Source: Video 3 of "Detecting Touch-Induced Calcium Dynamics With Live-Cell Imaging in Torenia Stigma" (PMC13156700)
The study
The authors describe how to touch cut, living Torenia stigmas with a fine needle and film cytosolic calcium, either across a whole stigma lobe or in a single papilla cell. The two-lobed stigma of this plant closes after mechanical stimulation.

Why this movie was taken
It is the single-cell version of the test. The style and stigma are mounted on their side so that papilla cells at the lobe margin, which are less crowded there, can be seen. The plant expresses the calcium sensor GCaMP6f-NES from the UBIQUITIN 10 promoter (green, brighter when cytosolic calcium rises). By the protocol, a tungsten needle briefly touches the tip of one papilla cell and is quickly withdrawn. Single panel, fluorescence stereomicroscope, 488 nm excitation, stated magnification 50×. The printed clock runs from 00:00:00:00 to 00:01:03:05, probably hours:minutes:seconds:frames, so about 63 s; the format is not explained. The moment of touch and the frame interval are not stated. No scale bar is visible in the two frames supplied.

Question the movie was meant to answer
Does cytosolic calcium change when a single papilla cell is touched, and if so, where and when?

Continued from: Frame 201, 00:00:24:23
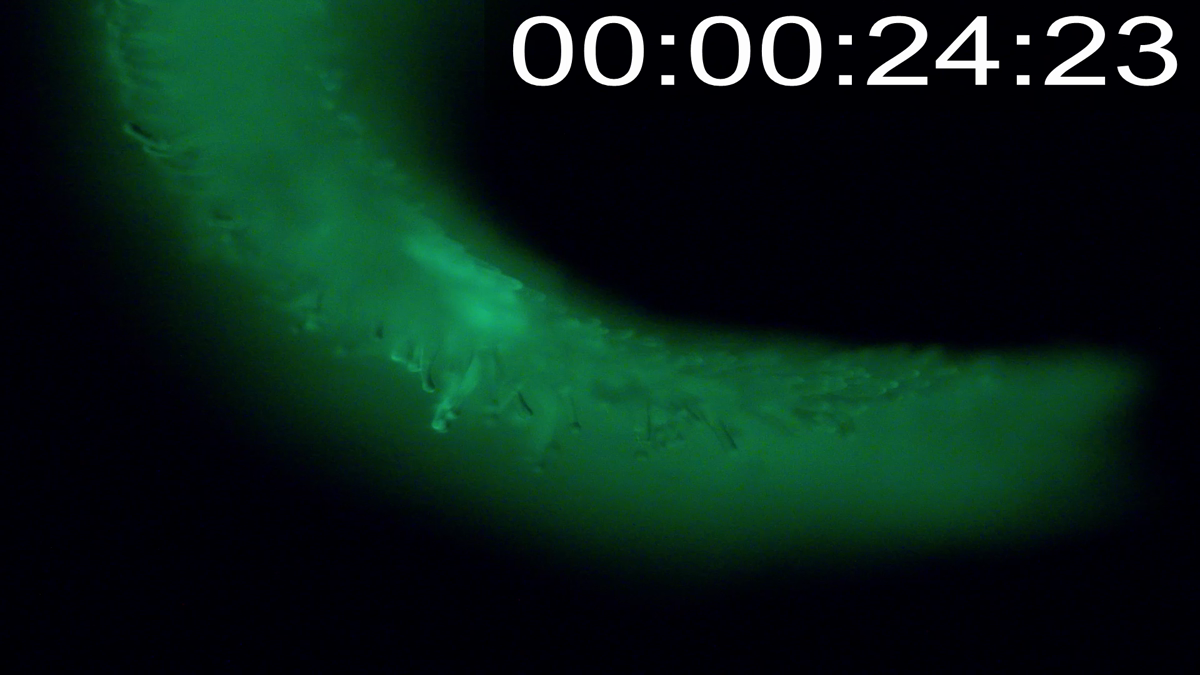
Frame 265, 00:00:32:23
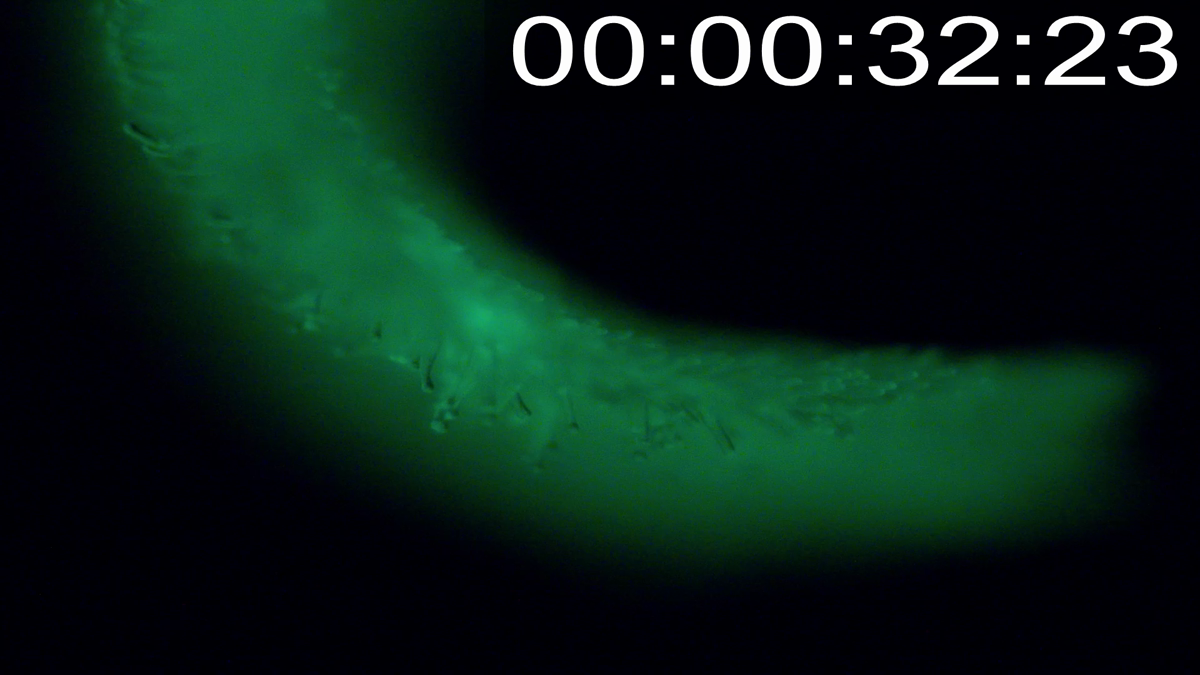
The lobe passes its calcium peak in this interval, while the touched papillae recover well ahead of it. GCaMP6f-NES at the slanting papilla's tip falls from about 32% to 10% above pre-touch by 31 s, and the curved papilla from about 19% to 9%. The opposite margin turns down after about 26 to 27 s, the compact patch peaks at about 56% near 27 to 28 s, and the tissue between patch and papillae peaks only around 29 to 31 s. The response is thus still moving outward while its earliest cells recover, as expected if each cell has its own transient.

Between 31:08 and 31:11 the signal drops at once in every responding place, for example from about 42% to 31% at the opposite margin, while unresponsive tissue barely changes. Recovery would hardly do this in one frame. A few seconds were probably cut there, perhaps about three, although the printed clock runs on. Either side of the step, the decline is gradual and local, which fits pumps and exchangers outpacing a dwindling influx and argues against bleaching. The patch is still about 44% up at 32:23. The lobe keeps its shape, with no visible closure.

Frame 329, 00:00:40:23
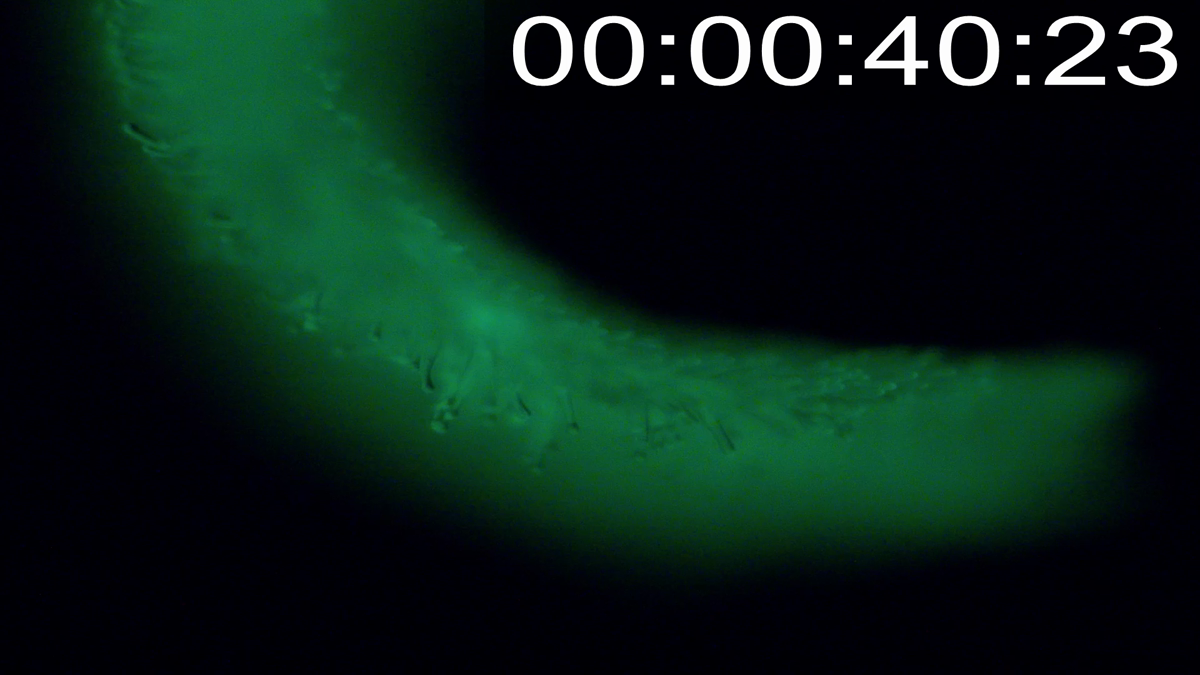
The responding lobe cells continue to lower their cytosolic calcium steadily, and the patch behind the touched papillae remains the most raised. GCaMP6f-NES there falls from about 44% to 28% above its pre-touch level by 40:23, so about half of its peak response is still present. The streak along the opposite margin falls from about 28% to 15%, and the tissue nearer the papillae from about 37% to 23%. The rest of the lobe changes by only a few per cent and papillae stay similarly sharp, so bleaching or refocusing explains this poorly.

A tail more than 20 s after the needle left far outlasts the sensor's own decay. It probably means that calcium still leaks in or that pumps work slowly there, although a higher peak would also take longer to clear. Meanwhile, the touched papillae are within about 3% of their pre-touch brightness. The small bright outlines still seen at their tips are therefore mostly refraction or dense cytoplasm, as they were before contact. No new cells respond, and the lobe does not close.

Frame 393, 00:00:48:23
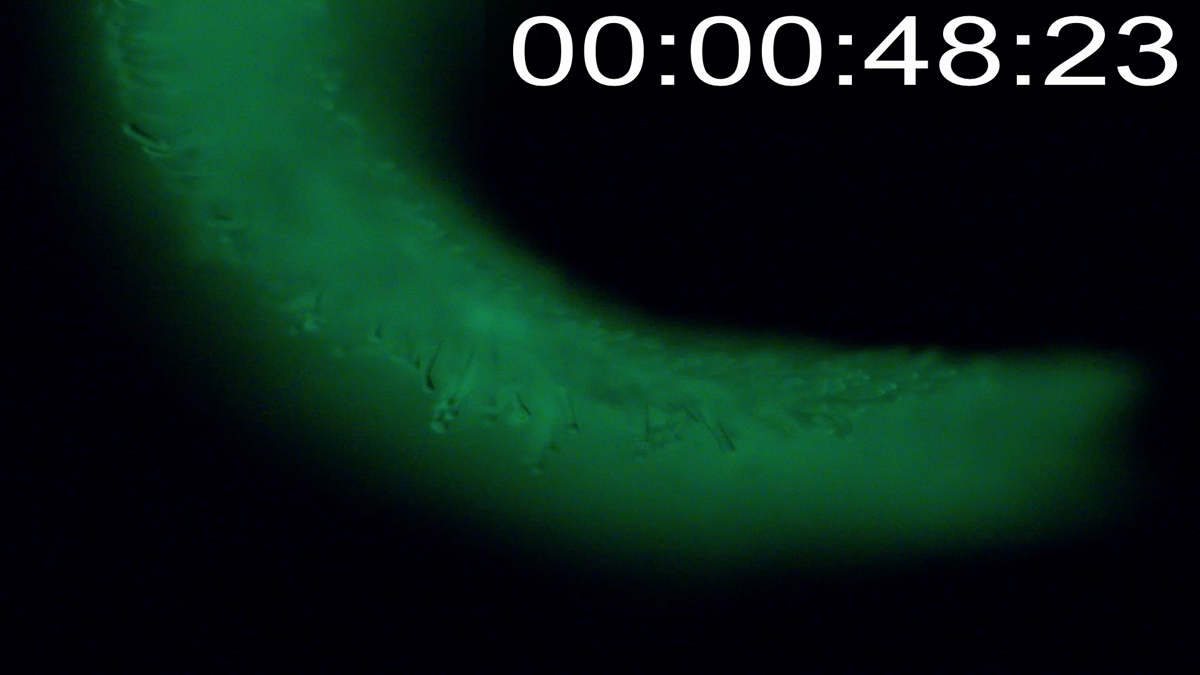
The stigma is settling back towards its resting calcium level, but the lobe transient is not over. GCaMP6f-NES in the patch behind the touched papillae falls from about 28% to 17% above its pre-touch level by 48:23, slowly and without a second rise. It loses fewer units than in the previous eight seconds but a similar share of what was left, nearly 40%. That is how recovery looks when pumps and exchangers remove calcium in proportion to the excess, with a time constant here of roughly 16 to 18 s. The remnant is therefore still mostly raised calcium, not just the normal brightness of that spot.

No other papilla or part of the lobe begins to respond, so the signal appears to have ended locally rather than travelling on. More than 30 s after the needle left, the lobe keeps its shape; this touch probably fell short of triggering closure, although the side mounting could hide a small movement.

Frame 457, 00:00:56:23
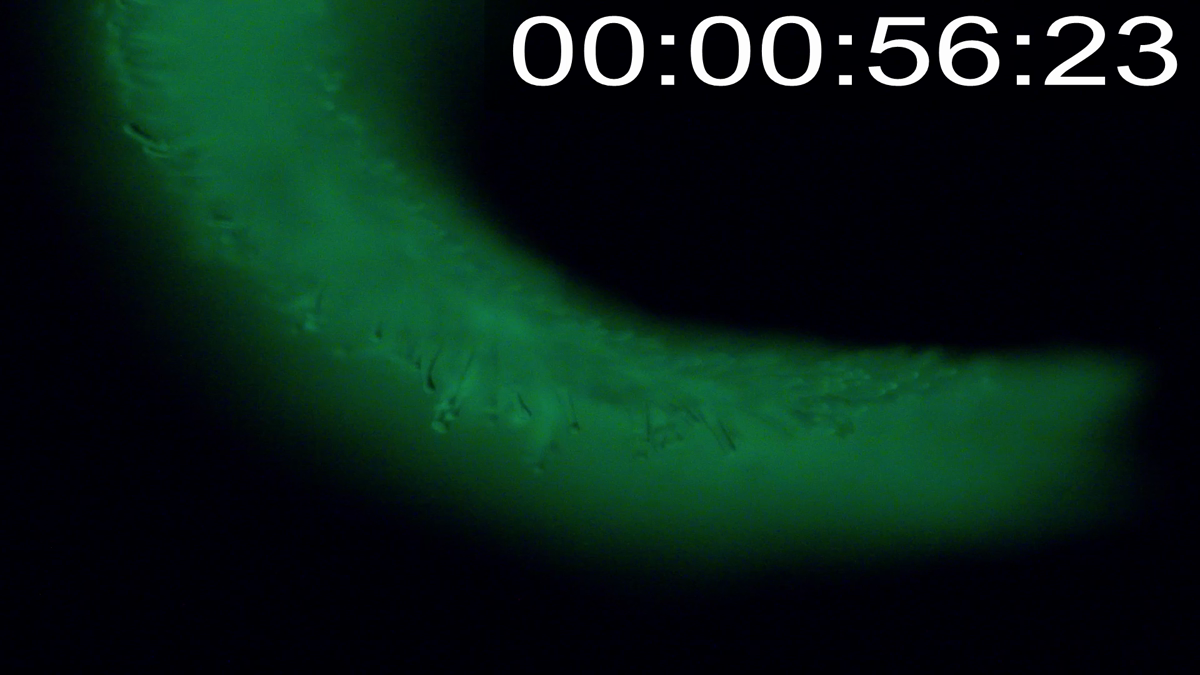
The stigma is now close to its resting calcium level, although the patch behind the touched papillae has not quite reached it. GCaMP6f-NES there falls from about 17% to 7% above its pre-touch level, blending into the surrounding lobe without rebounding. Distant tissue changes by about 1%, so the glow left at 48:23 was mostly residual calcium still being pumped out. The opposite margin, which responded earlier, is already within about 2% of its starting level.

The touched papillae keep the same small tip outlines at their pre-touch brightness, and no other papilla or lobe region responds. A single transient, rather than repeated oscillations, is therefore the simplest reading so far. About 40 s after the needle left, the lobe keeps its curvature apart from a slight drift, so there is still no sign that this local response led to closure.

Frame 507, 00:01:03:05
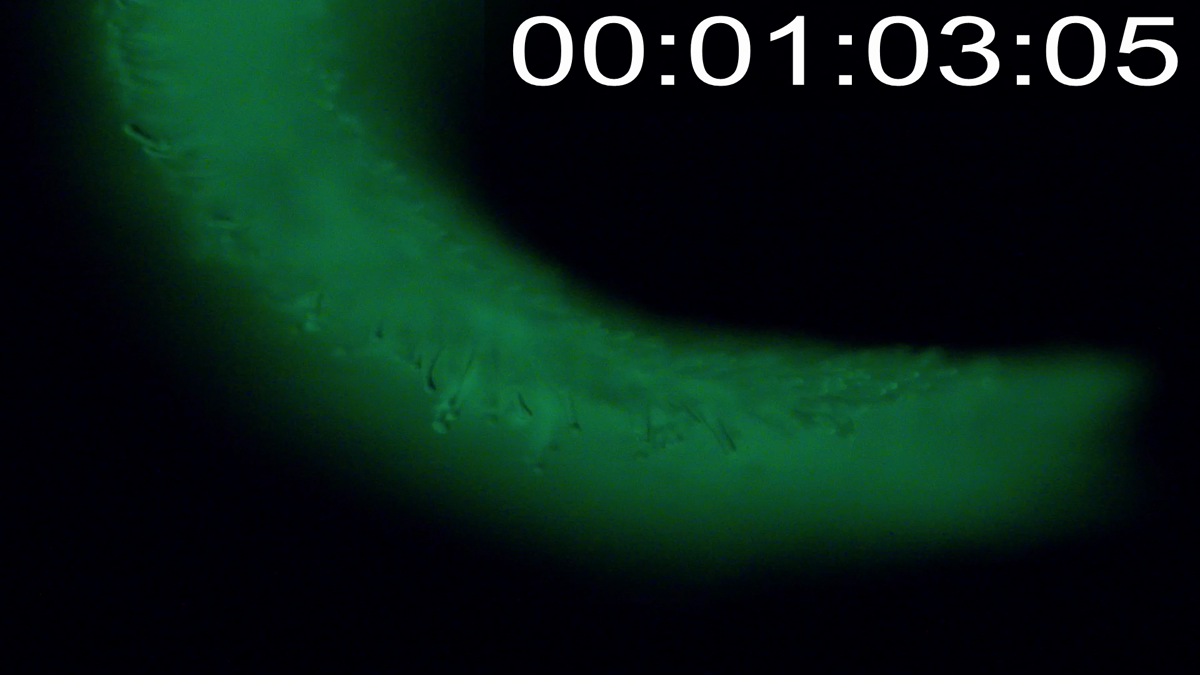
The lobe completes its recovery, and the stigma ends the movie at or very near its resting calcium level. Over these last six seconds GCaMP6f-NES in the patch behind the touched papillae falls from about 7% to 2% above its pre-touch level, while distant tissue changes by about 1% or less. The faint glow that remains is mostly that spot's normal brightness, which was already slightly higher before the touch, so calcium entry and removal are nearly back in balance. The papillae keep their outlines and none brightens again.

Taken together, the movie supports one local transient. Two papillae at the contact site and a spot near the opposite margin rise within about a quarter second of the push, the signal then spreads through nearby lobe tissue over several seconds, and recovery takes tens of seconds. The needle hid the exact onset, and the movie does not show how the far spot was reached. The lobe keeps its curvature, its two ends moving by no more than about 1% of its width relative to each other since 18:17, so no closure is visible within about 46 s of the needle leaving.

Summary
Papillae sense contact at the surface of the stigma lobe. In other plant cells, touch commonly opens calcium-permeable channels, and pumps later remove the calcium. Here GCaMP6f-NES shows no rise through 16:11, despite needle passes near 12 s and 14 to 15 s. Between 16:11 and 16:17 the needle pushes the lobe briefly aside. By 16:23 two neighbouring papillae, one curved and one slanting, are about 20% brighter, and a spot near the opposite margin is 10% brighter. The slanting tip reaches about 36%. From the far spot, calcium spreads along that margin and back towards the contact side, peaking at about 53% at the margin near 26 s, 56% in the patch near 28 s, and later still nearest the papillae. The papillae largely recover by 31 to 33 s, the patch only by about 1:03. A sudden drop at 31:11 suggests that a few seconds were cut. The lobe does not visibly close.

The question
The movie answers partly. Cytosolic calcium does change after touch: within about a quarter second in two papillae at the contact site and at one spot across the lobe, then over several seconds in the tissue around that spot. Frame 16:23 against 16:11 shows the first response, 18:17 to 24:23 the spread, and 40:23 and 1:03:05 the recovery. The lobe response is the stronger evidence, because refocusing cannot easily give local gain, ordered spread and slow decay. The movie does not isolate a single-cell response: the needle hid contact, two papillae responded, and the whole lobe was pushed.

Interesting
First, the far spot rises almost together with the papillae, about half the lobe's width away, whereas later spread over similar distances takes seconds. Fast and slow signals may both be present. In Arabidopsis, a flicked trichome starts a wave of only about 1 µm/s [PMC8904797], while calcium signals in Venus flytrap trigger hairs move at about 2.7 mm/s [PMC8857258]. Strain from the push could equally act at the far spot directly. I am confident of the timing, not the cause; faster imaging with a scale, needle force and voltage measured, and channels or plasmodesmata blocked would help.

Second, the response stays local and the lobe does not close. In the companion front-view movie, a touch makes the lobe about 3.5 times brighter within about 0.6 s, and its outline changes within seconds. A threshold between local and lobe-wide responses, as in flytrap hairs [PMC8857258], is possible, but the two views are not matched. Confidence is moderate; graded touches in one view would test it.

Third, the slanting papilla falls to half its peak by about 27 s, the patch only near 41 s. Slower pumps, longer influx or the patch's higher peak could explain this. Confidence is moderate; ratiometric traces with pump inhibitors would test it. The long, straight papilla only blurs in place, so it gives no evidence of injury.

